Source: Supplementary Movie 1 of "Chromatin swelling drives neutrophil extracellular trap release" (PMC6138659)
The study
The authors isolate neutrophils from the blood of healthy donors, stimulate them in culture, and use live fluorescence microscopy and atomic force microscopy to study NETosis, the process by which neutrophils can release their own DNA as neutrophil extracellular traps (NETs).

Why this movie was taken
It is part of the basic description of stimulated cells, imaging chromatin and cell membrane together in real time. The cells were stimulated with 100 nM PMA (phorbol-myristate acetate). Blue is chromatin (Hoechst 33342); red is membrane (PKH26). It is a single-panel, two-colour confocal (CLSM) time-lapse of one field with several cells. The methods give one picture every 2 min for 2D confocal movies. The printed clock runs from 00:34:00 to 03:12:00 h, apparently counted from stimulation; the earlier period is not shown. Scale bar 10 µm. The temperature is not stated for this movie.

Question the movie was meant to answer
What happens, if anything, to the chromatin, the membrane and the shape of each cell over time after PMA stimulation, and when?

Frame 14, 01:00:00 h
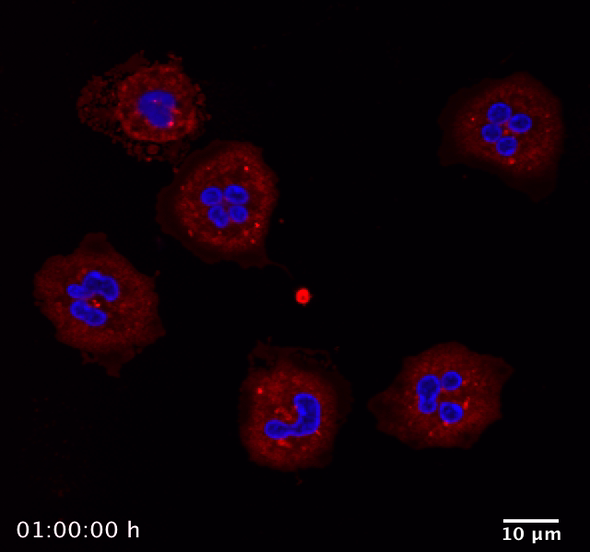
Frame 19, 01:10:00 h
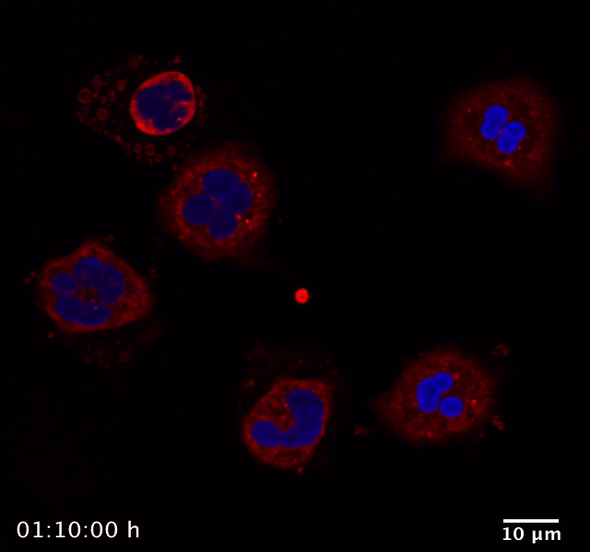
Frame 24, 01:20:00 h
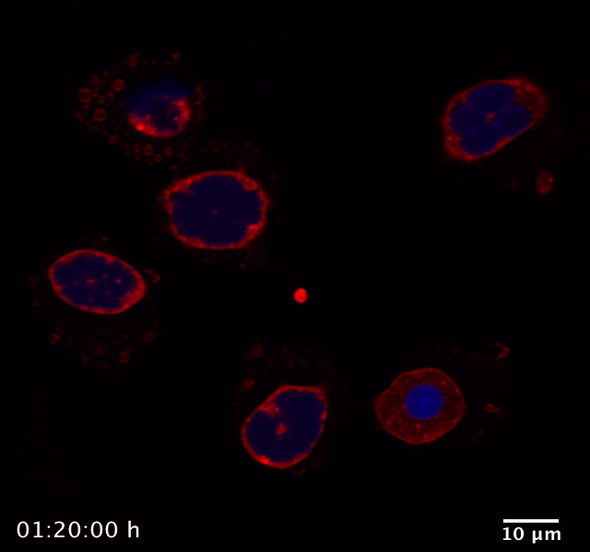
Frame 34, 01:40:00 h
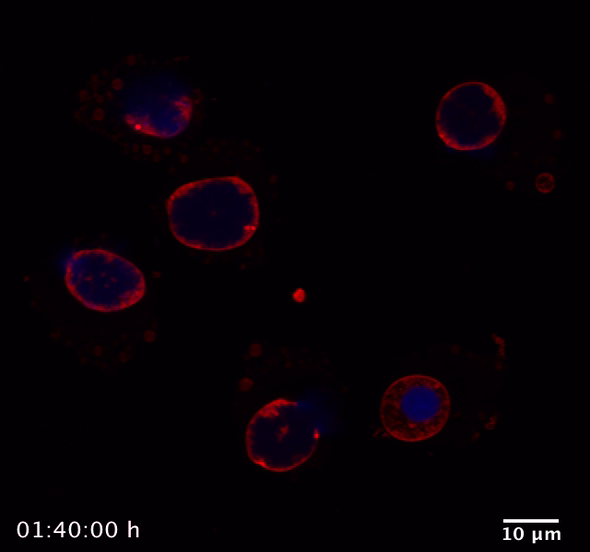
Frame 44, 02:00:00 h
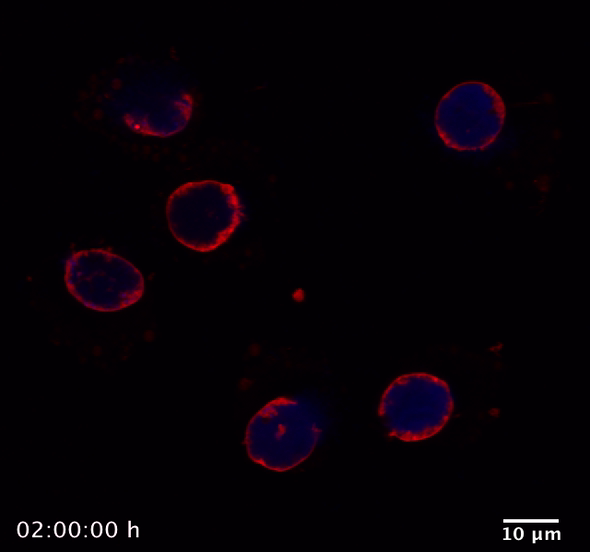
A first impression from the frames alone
Two routes of chromatin decondensation: one neutrophil pauses with a single round compact nucleus, then its chromatin permeates the cytoplasm instead of swelling as lobes. Seen: in most other cells the separate lobes swell while keeping their outlines and push PKH26 membranes to the rim. The lower-right cell instead gathers its lobes into one compact ball by frame 21, rounds up, and keeps that ball with evenly distributed cytoplasmic membranes until about frame 40. By frame 41 Hoechst is diffuse through nucleus and cytoplasm while PKH26 still outlines the old nuclear space. Membranes reach the rim only in the next frames, and a rim gap opens almost at once. Inference: the nuclear envelope became leaky before the chromatin had expanded mechanically, so this cell may be blocked at a checkpoint after lobe fusion and before decondensation. In the other cells the envelope may have stretched with the swelling lobes. Caveats: this is one cell in one optical plane, and another form of death with nuclear rounding is possible.

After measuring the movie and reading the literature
Chromatin "leak" comes from a duplicated membrane frame
One neutrophil out of six really does hold a small round nucleus for about 40 minutes before its DNA suddenly expands, but the picture that seemed to show DNA leaking past an intact nuclear outline pairs a new DNA image with a repeated, older membrane image.

Six PMA-treated neutrophils undergo NETosis here. The first reader proposed that the lower-right one takes a second route: a fused nucleus, a pause, then chromatin leaking through the cytoplasm past the old nuclear outline.

What speaks against that comes first. The red image at frame 41 is that of frame 40, repeated over the whole field; it is the only one of 79 red steps with no changed pixel, and floating debris is frozen. Blue does advance. Before frame 40 the small movements of blue and red agree without delay in 6 of 6 cells; after frame 43 red is one frame late in 6 of 6. Blue is missing from the last frame, and Movie 2, a crop of this one, carries the same fault. Blue 41 therefore belongs with red 42, where membranes already line the rim and the gap is open. Correctly paired, no frame shows chromatin permeating an intact cytoplasm. Whether the envelope opened before or during expansion cannot be told: there is no envelope marker and the interval is 2 min.

The pause is real, in 1 of 6 cells. The nucleus is one smooth ball of 36-41 um2 for about 40 min while the cell shrinks from 313 to 118 um2. Blue area then goes from 39 to 94 um2 in one step. The upper-left cell is also a ball, for one frame, before it swells, and the upper-right one only clusters.

I looked for the pause elsewhere. In wide-field Movie 3 my score gave 8 of 50 nuclei with compact runs of 16 min or more, but on viewing them only one is a clear ball, for 10-18 min. So the ball stage occurs, while a 40-min pause is not repeated, and neither a continuum nor a separate class is established.

The paper already describes lobe merging, lamin tears at the start of expansion, a ball at t1 in Fig. 2d and two populations by expansion time course, the smaller (<10%) expanding until rupture. The end of the lower-right cell resembles that smaller group. I found no long pause and no mention of the repeated frame in the parts I read.

One point of mild interest survives: in this cell most rounding came before visible swelling. That is one cell in one plane, cause untested. Practical caution: after 01:52, red in this movie should be shifted one frame earlier.

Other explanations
(a) Envelope leaks before expansion. For: the f41 overlay, and lamin B1 tears at t1 in the paper. Against: the overlay is mispaired; correctly paired, expansion and membrane displacement fall in the same 2-min interval, so order is unresolved; no envelope marker. Shown by this movie: no. About 5%. (b) A checkpoint or distinct fused-nucleus class. For: 40-min plateau, not matched by the other 5 cells or the 50 of Movie 3, which speaks against my continuum. Against: one cell, no perturbation. About 15%. (c) Another death with pyknotic rounding, opening late. For: shrunken cell and ball nucleus. Against: it decondenses and opens like its neighbours. About 10%; no caspase or other marker. (d) Ball is tightly stacked lobes, not fused. For: an inner arc persists in the ball and after expansion. Against: single smooth outline for 20 frames. Overlaps the others; untestable in one plane. (e) Paper's 'population 2' (expands until rupture, no plateau; under 10% of cells). For: LR opens at the rim in the re-paired expansion frame and its blue area goes on rising (94 to 124 um2). Against: the paper does not link that group to a ball pause. Plausible for the end phase only.

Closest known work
PMC6138659 (source, opened): same sequence of lobe merging, ball nucleus in one example at t1, lamin tears at t1, swelling, and two populations by expansion time course. Left as new: only the 40-min pause in one cell with retraction during it, and the movie fault. PMC10486724 (opened in part): fusion of nuclear segments before membrane disruption by AFM/CLSM on fixed cells; no time course per cell. Openings only: PMC10418979, PMC5423591, PMC11384698. Thiam et al. 2020, PMC7132277, could not be opened; from memory it describes nuclear rounding before envelope rupture, an unchecked lead that could make the remainder known.

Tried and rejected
Codec skipping as the cause of unchanged red: rejected, because the lag stays +1 to the end in 6 of 6 cells. Focus or bleaching for the f41 blue drop: unlikely, as area jumps in the same step and other cells hold steady. My first reading, a continuum of ball pauses in Movie 3: withdrawn; the wide-field score passes rings and clustered lobes, and only 1 of the 8 long runs is a clear ball. I also first counted 4 runs ending within 3 min of expansion; by last compact frame the gaps are 2, 3, 3, 4, 4 and 4 min in 6 of 8, and 15 and 20 min in the other two. 'Swelling cannot have caused rounding' was too strong and is narrowed. IoU of blue with the red outline fails once the rim opens. LR blue rising after opening is not specific: upper-right and lower-middle also brighten.

